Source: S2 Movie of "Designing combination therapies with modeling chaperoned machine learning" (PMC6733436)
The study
The authors build a computer model of how single cancer cells live or die after the DNA-damaging drug cisplatin, the death ligand TRAIL, or both, and compare it with live imaging of the human colon cancer line HCT116.

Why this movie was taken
It is one of three treatment movies (cisplatin, TRAIL, both) and appears to be the TRAIL-alone condition, 25 ng (25 ng/ml in the text). The caption also says cisplatin was added at 1.5 h; this is probably a slip, since the matching data file lists TRAIL only, added between frames 5 and 6, but it is not certain. Cells are HCT116 p53-VKI: one p53 allele is tagged with Venus (yellow, p53 level), overlaid on phase contrast (grey), where death is judged by cell shape. They also carry a nuclear mCerulean marker, not mentioned as displayed. Single panel; one frame every 15 min for 74 h; drug at 1.5 h; clock top left; scale bar 30 µm. Yellow contrast is the same in all three movies.

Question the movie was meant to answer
What happens to cell number, cell survival and p53-Venus signal over time under this treatment, and when do any deaths occur?

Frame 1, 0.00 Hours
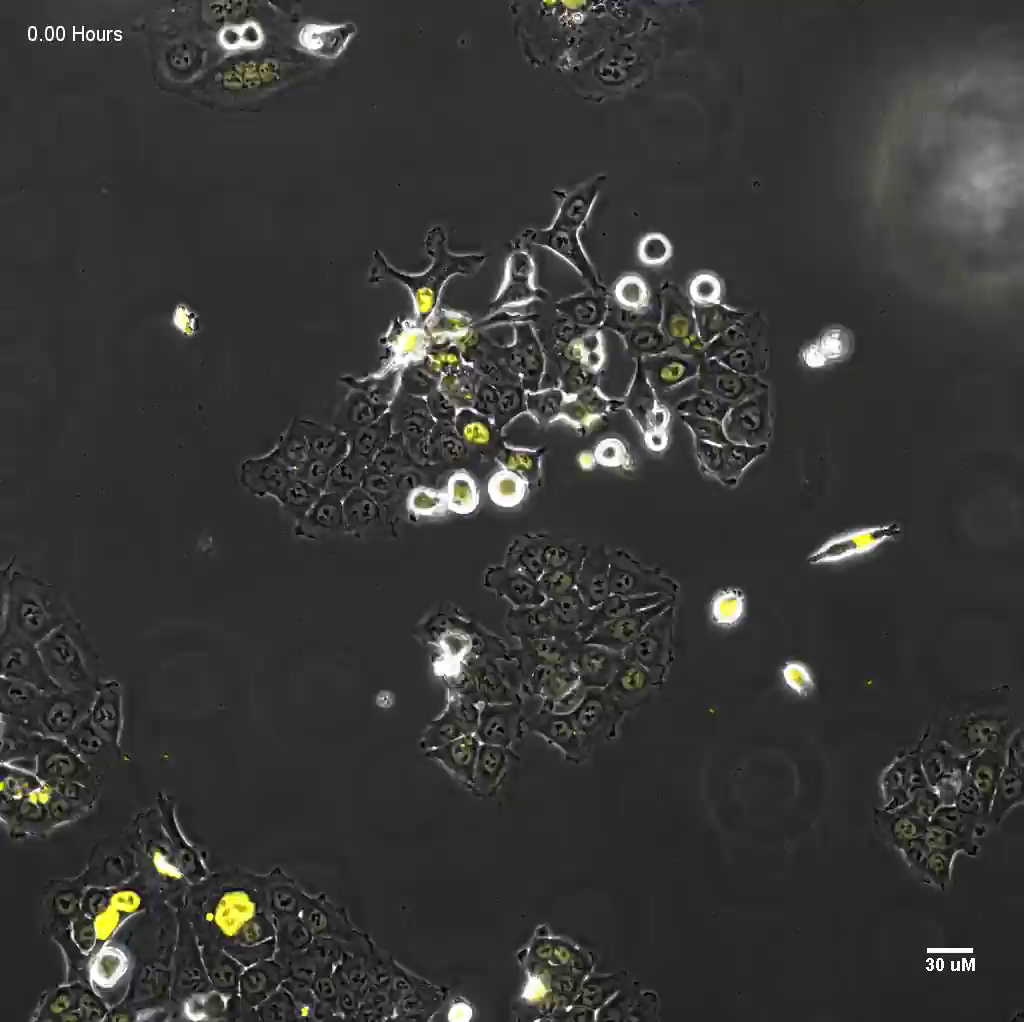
These HCT116 colon cancer cells grow as flat epithelial islands, with cells joined along shared borders and open substrate left to spread into. They carry functional p53, which MDM2 normally keeps scarce by marking it for degradation; DNA damage stabilises it, so nuclear Venus reports p53 level. TRAIL takes another route: it binds death receptors DR4/DR5, which activate caspase-8 and then, in HCT116, usually need Bid and Bax to open the mitochondria before executioner caspases finish the cell. That route does not need p53 to rise, so the test is whether cells die without a p53 response, when, and whether survivors regrow.

No drug is present yet, and the population looks largely healthy: most cells are spread, with clear nuclei and nucleoli and little p53-Venus. Basal p53 is already uneven, however. A few attached cells have strong nuclear signal, including one very large, lobed nucleus in the lower-left island, probably polyploid or spontaneously damaged. Rounded, refractile cells also sit on or beside the islands; the paired ones are probably dividing, but one frame cannot separate mitosis from detachment or death. Several shrunken, bright cells probably were dying already, and their signal may partly be autofluorescence, so later deaths must be judged against this background.

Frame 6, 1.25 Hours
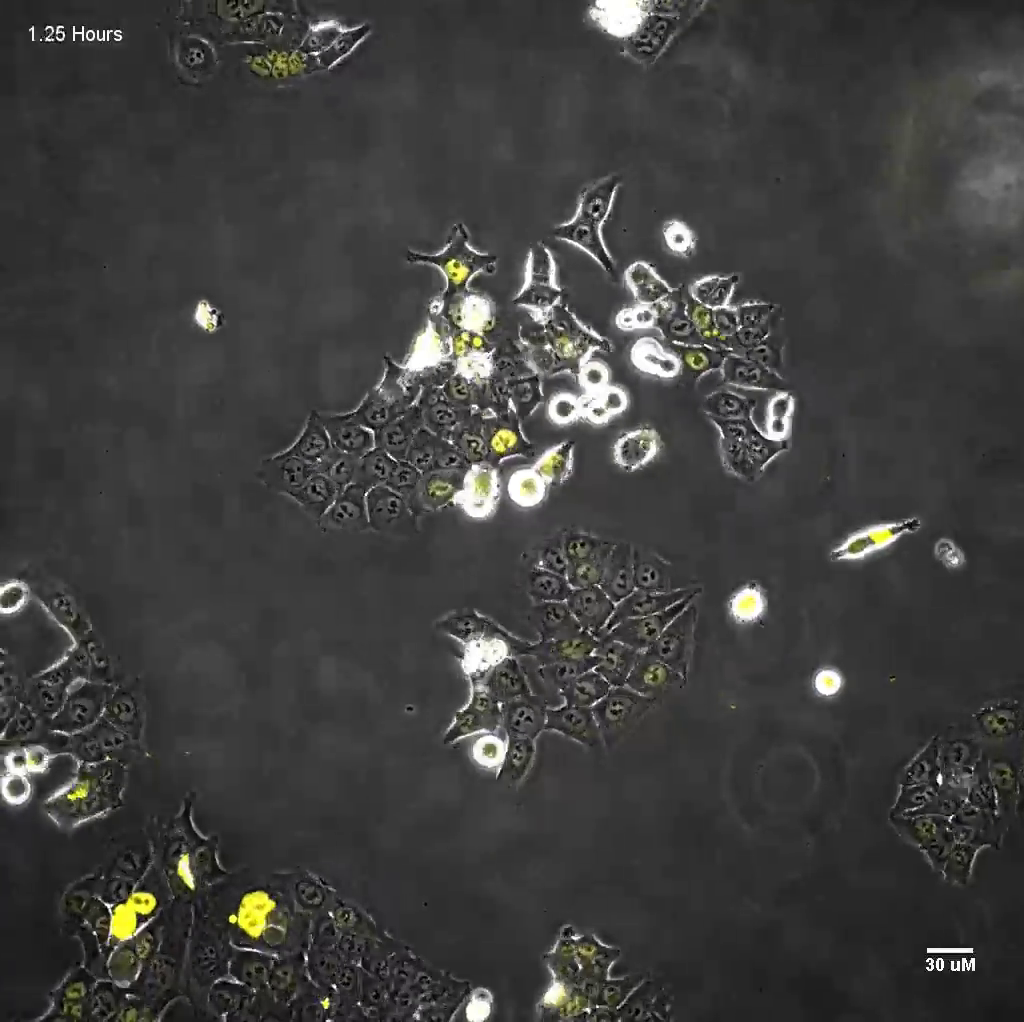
The islands are proliferating, and following the rounded cells resolves much of the earlier ambiguity. At the outer edge of the upper central island, an attached cell balls up by 0.50 h and has become a two-lobed pair by 1.25 h, as expected when mitosis ends in cytokinesis. Other rounded cells nearby also become doublets, while the pair in the top island and the rounded cell in the lower-left island have flattened again, so they were dividing rather than dying. The upper central island also splits as its bridging cells retract and round, probably because mitotic cells weaken their hold on substrate and neighbours.

Strong p53-Venus stays in much the same few cells, with no general rise. The field jumps between 1.00 and 1.25 h, consistent with handling for drug addition between frames 5 and 6 rather than at 1.5 h. Even so, TRAIL would have had only minutes to act, and the rounding began before it. A few bright, ragged clumps remain probable background death.

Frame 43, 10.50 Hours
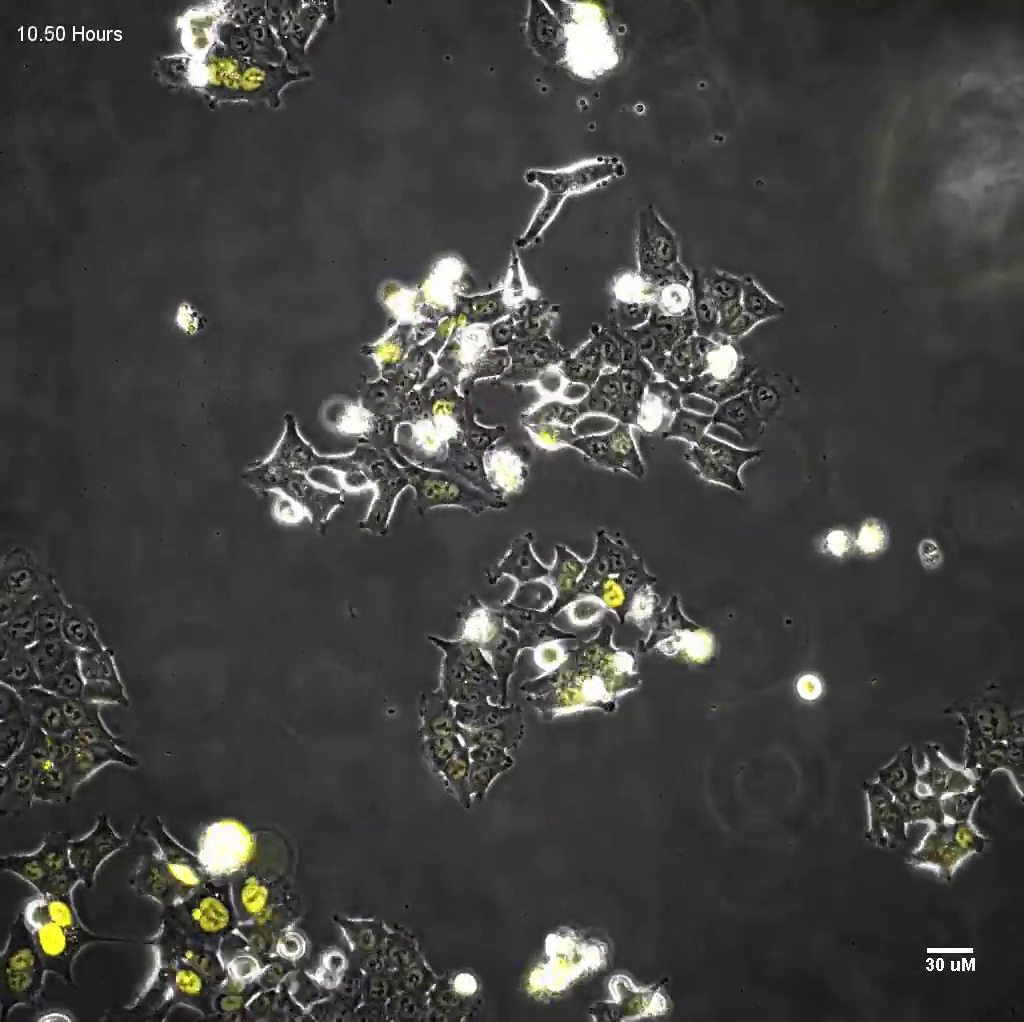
TRAIL is probably now killing a fraction of the cells. From about 4 to 6 h, attached cells round up and collapse into bright, ragged bodies that do not flatten again, unlike the earlier mitotic cells. The small island at the bottom becomes mostly a clump of such bodies, and the lower central island opens into gaps. Some debris was there from the start, and at least one bright body drifted in, so not every clump is a new death. A delay of hours fits caspase-8 signal building toward a mitochondrial threshold that differs between cells.

Survivors remain active: rounded cells in the upper centre respread and rejoin the two islands by about 9 h. p53-Venus shows no general rise, although one nucleus in the lower central island brightens, so p53 induction does not appear necessary for these deaths. The giant p53-bright cell completes a division: its p53-Venus spreads through the cell at 4.0 h, as when the nuclear envelope opens, it is a ball by 4.5 h, two-lobed at 4.75 h and flat before 6 h. The two daughters carry bright nuclei of similar size, each a little under half the original, so neither high p53 nor probable polyploidy stopped it cycling or forced an obviously unequal split.

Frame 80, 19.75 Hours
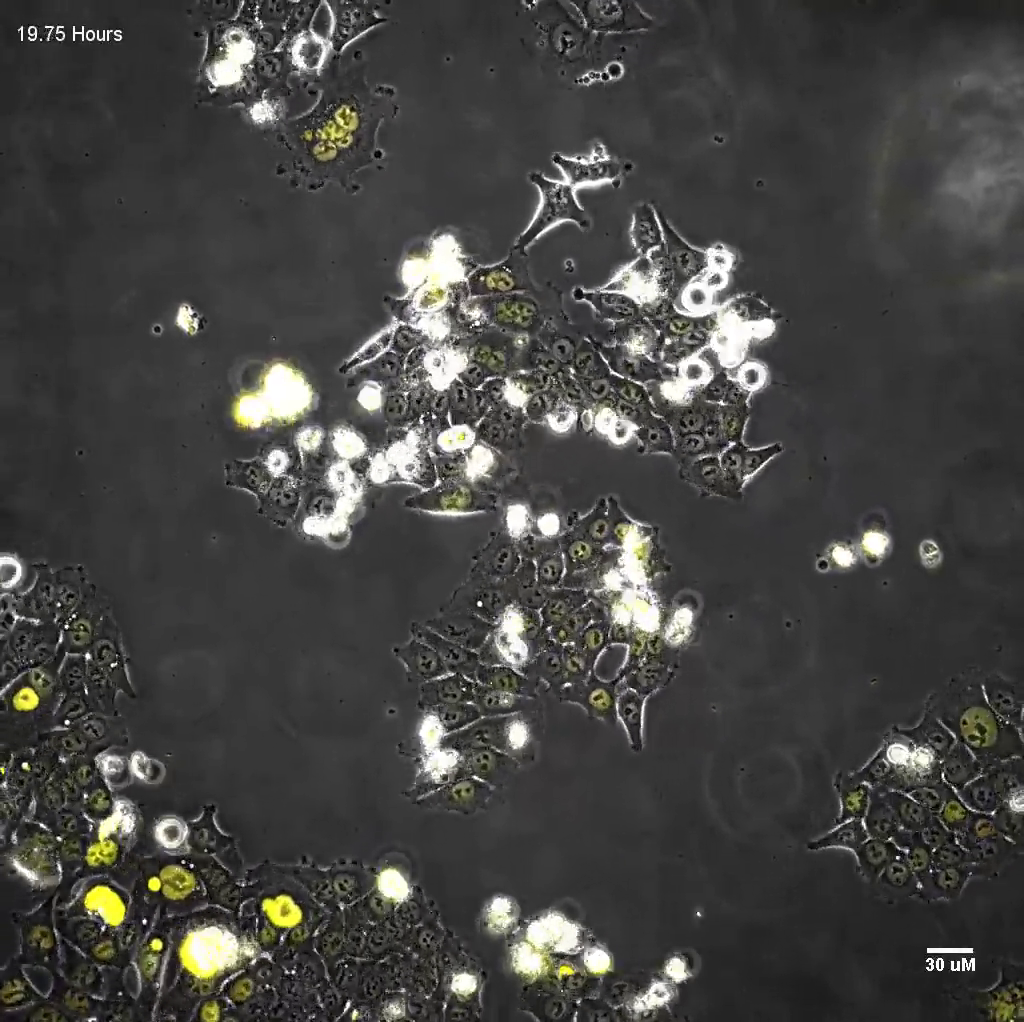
Killing continues, but survivors now appear to hold their ground and spread. Attached bright bodies roughly double, from about 20 to about 40, and collapse is heaviest on the left of the upper central island and the right of the lower one. The dead mass beside the upper island is not all local: a clump released from the top island by 15 h drifts there. Dead cells that stay attached also overstate the current death rate. One ball in the lower central island stays round from 12.5 to 18 h, many times longer than a normal division here, then turns ragged, so it may have died during a stalled mitosis rather than by ordinary TRAIL apoptosis.

From about 15 h, flat cells with clear nucleoli close the gaps within the islands, and the area covered by cells grows from about a third of the field to over 40%. The right-hand island becomes larger and more crowded, so division as well as spreading probably drives recovery. Such fractional killing fits cell-to-cell differences in caspase-8 activity. Smooth rounded cells newly on the upper island's right could be mitotic or dying.

More nuclei show modest p53-Venus, but only in step with cell area, and most remain dim. The top island's strongly lobed or multinucleate p53-positive cell spreads and survives, while the bright nucleus in the lower central island is lost among dead bodies, so p53 level does not simply predict fate.

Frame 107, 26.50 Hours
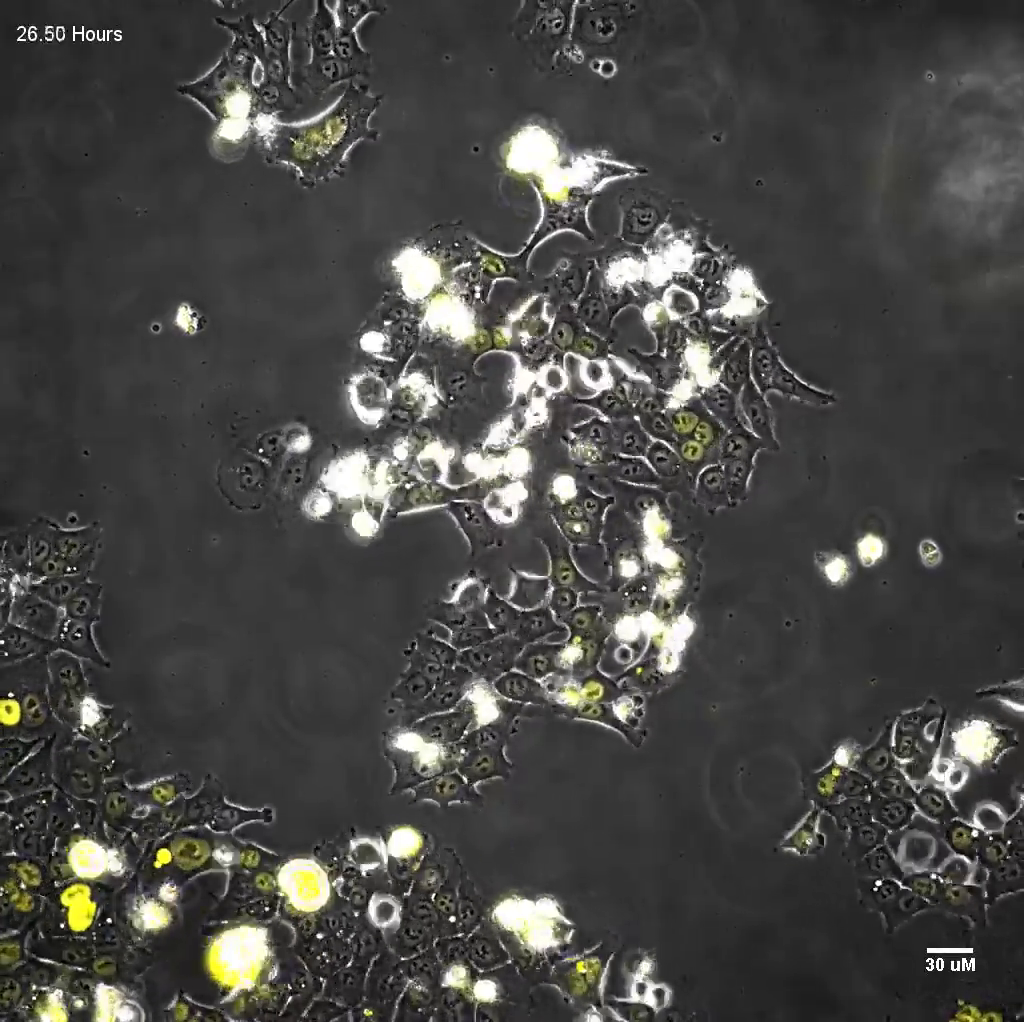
The population is now a balance of continuing division and delayed death. On the upper island's right, the smooth rounded cells appear to have had mixed fates: flat cells spread outward beside a growing row of bright, ragged bodies. The lower-left rounded pair flattens again, as after division, and survivors rejoin the upper and lower central islands. New rounding and retraction loosen the upper island's middle, however, so growth outpaces death less clearly than I suggested. The mass at its top is not a local death: the dead clump formerly on the left floats there by about 22 h.

In the right-hand island, the cell with the very large p53-Venus-positive nucleus rounds by 22 h, stays round for at least an hour, then becomes a bright ragged body. This may be death during failed mitosis of a polyploid cell, though TRAIL apoptosis is also possible. A p53-bright cell at lower left rounds only in the last hour; its fate is open. Most nuclei remain dim, so TRAIL still shows no general p53 response.

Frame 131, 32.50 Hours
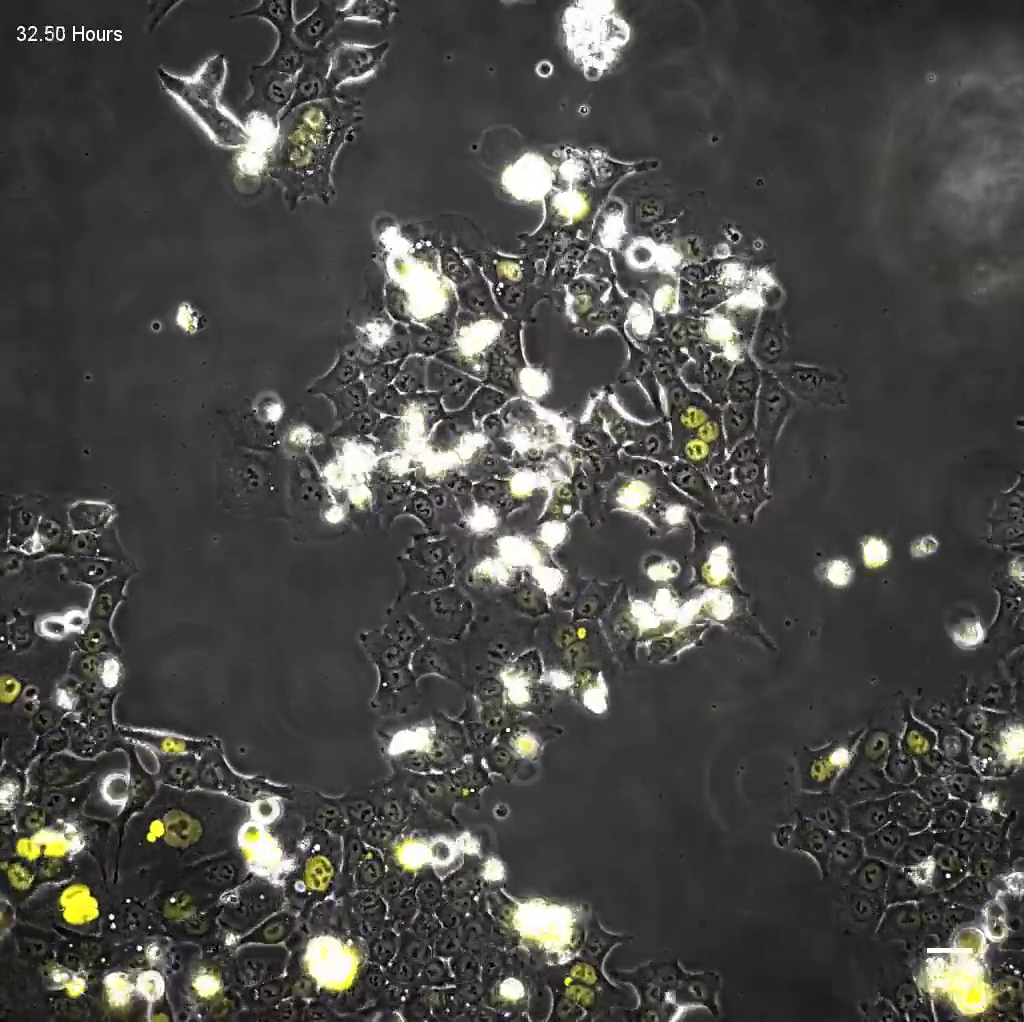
Growth again outpaces killing in most islands, although deaths continue more than a day after treatment. The rounded cells in the right-hand island flatten by about 29 h into a denser sheet, as after division, while the lower central island spreads to reach the lower-left one. In the upper island, bridging cells stretch thin and withdraw by about 30 h, leaving a gap with taut, concave edges. Loss of neighbours probably left contractile tension unbalanced, so this gap need not mean death. At the top edge, a ragged clump covers flat cells from about 29 h and grows until about 31.75 h; because it hides them, local death cannot be told from dead bodies drifting in.

The p53-bright cell that had just rounded at lower left divides, two-lobed at 26.75 h, and its two daughters reform bright nuclei. One sister stays flat; the other collapses into a granular, blebbed body between 30.75 and 31.25 h, about four hours after division. So sisters with similar p53 met different fates. A cluster of nuclei on the upper island's right, perhaps one multinucleate cell, roughly doubles its p53-Venus between 25 and 32 h yet stays attached. Most nuclei remain dim, so p53 rises in isolated cells without predicting death.

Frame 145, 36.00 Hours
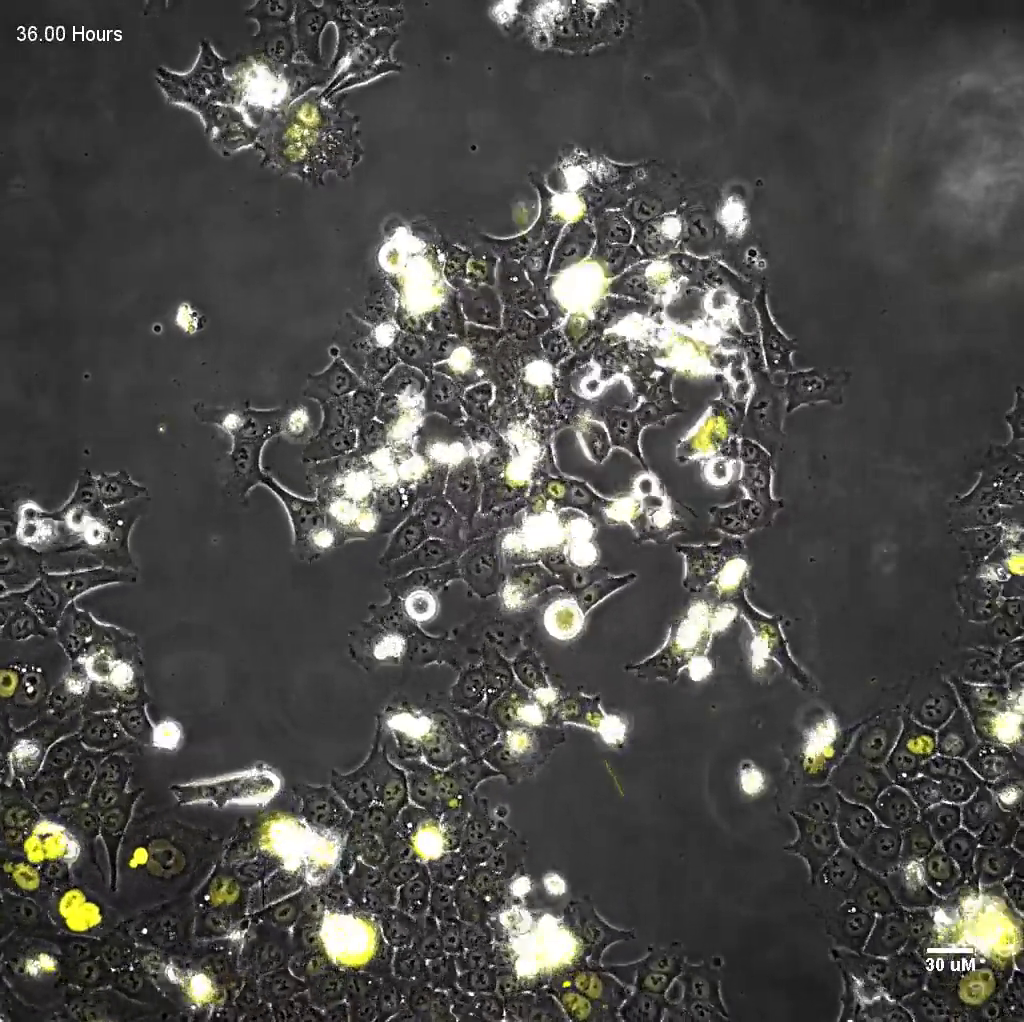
A p53-positive multinucleate cell is still cycling. On the upper island's right, the nuclear cluster is sharply outlined until 34.0 h. At 34.25 h its p53-Venus fills one retracting cell body, and by 34.5 h that cell is a smooth ball. The nuclei shared one cytoplasm, as suspected, and their envelopes probably broke down together at mitotic entry. It begins to change shape about an hour later, a near-normal mitotic duration, and by 36 h it is flattening irregularly with patchy, probably nuclear, p53-Venus again; whether it divided cleanly is unclear. In the lower central island, p53-Venus disperses through another cell, which is a ball by 35.75 h, probably also entering mitosis, while a p53-dim neighbour that rounded at about 34 h has not flattened.

Neighbours close the upper island's earlier gap by about 34.75 h, supporting reversible retraction rather than death, while a new gap opens around the rounding cell. The top-edge clump clears by about 35 h and exposes flat cells beneath, so it did not mark a mass death there. The lower central island's right side thins to a few cells among dead bodies. Most nuclei remain dim.

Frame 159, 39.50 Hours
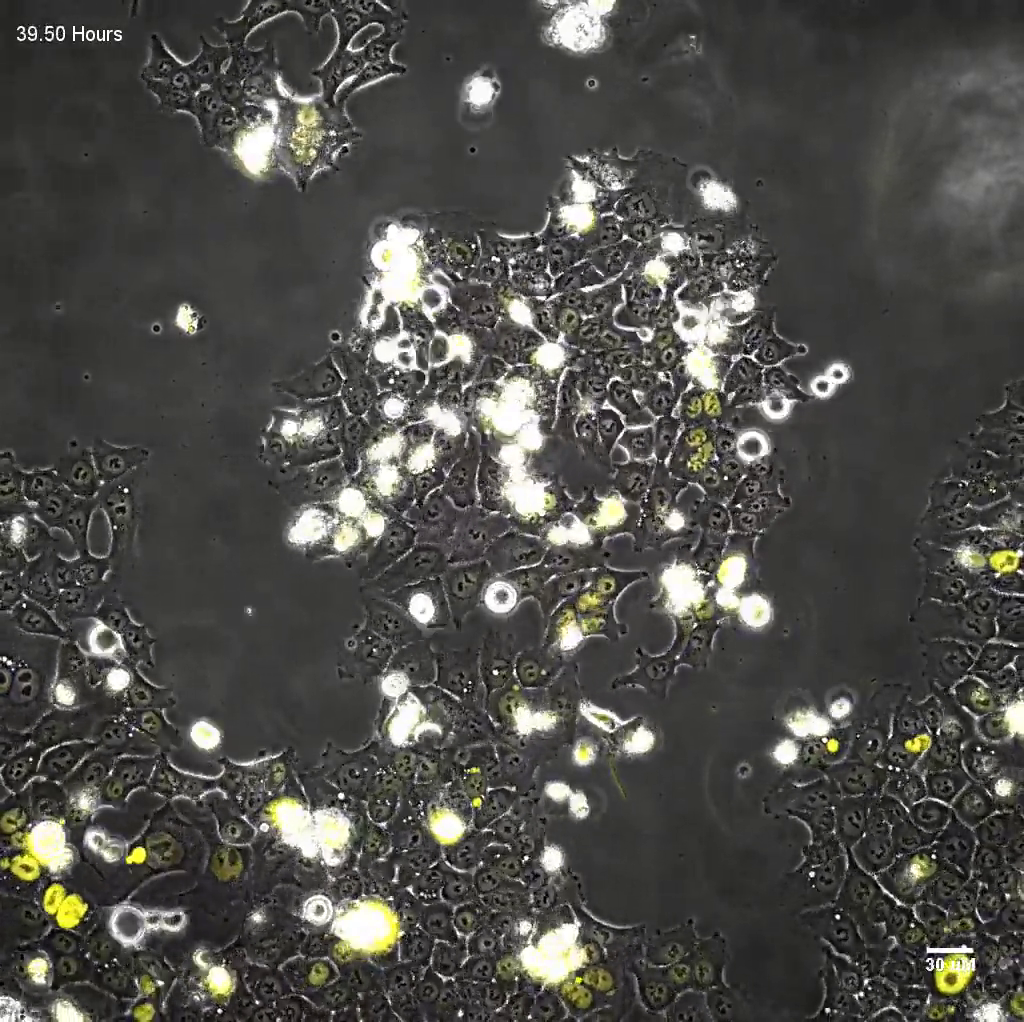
Two p53-positive cells are now leaving mitosis abnormally. On the upper island's right, the multinucleate cell respreads by about 37 h with two separated sets of irregular p53-Venus-positive nuclei. It may have divided into two multinucleate daughters, but no clear border shows it, so failed cytokinesis remains possible. The bright ball in the lower central island also flattens by about 37 h, with p53-Venus in several unequal patches. This supports mitotic entry for both and suggests chromosome missegregation, probably from pre-existing polyploidy.

Normal division and delayed death continue. A cell at the upper island's outer right edge rounds by 39 h and is a doublet half an hour later. In the lower central island, by contrast, the p53-dim cell that rounded at 34 h stays a ball for about four and a half hours, then shrinks into a bright body by 38.75 h. That is several times a normal mitosis here, so death during a stalled mitosis is a good candidate, though slow TRAIL apoptosis could also explain it. A second cell beside it rounds at about 37.75 h and stays round. Survivors are filling the upper island's gap and rejoining the central islands. Several dead masses float off, so their loss is not recovery. Most nuclei still have little p53-Venus.

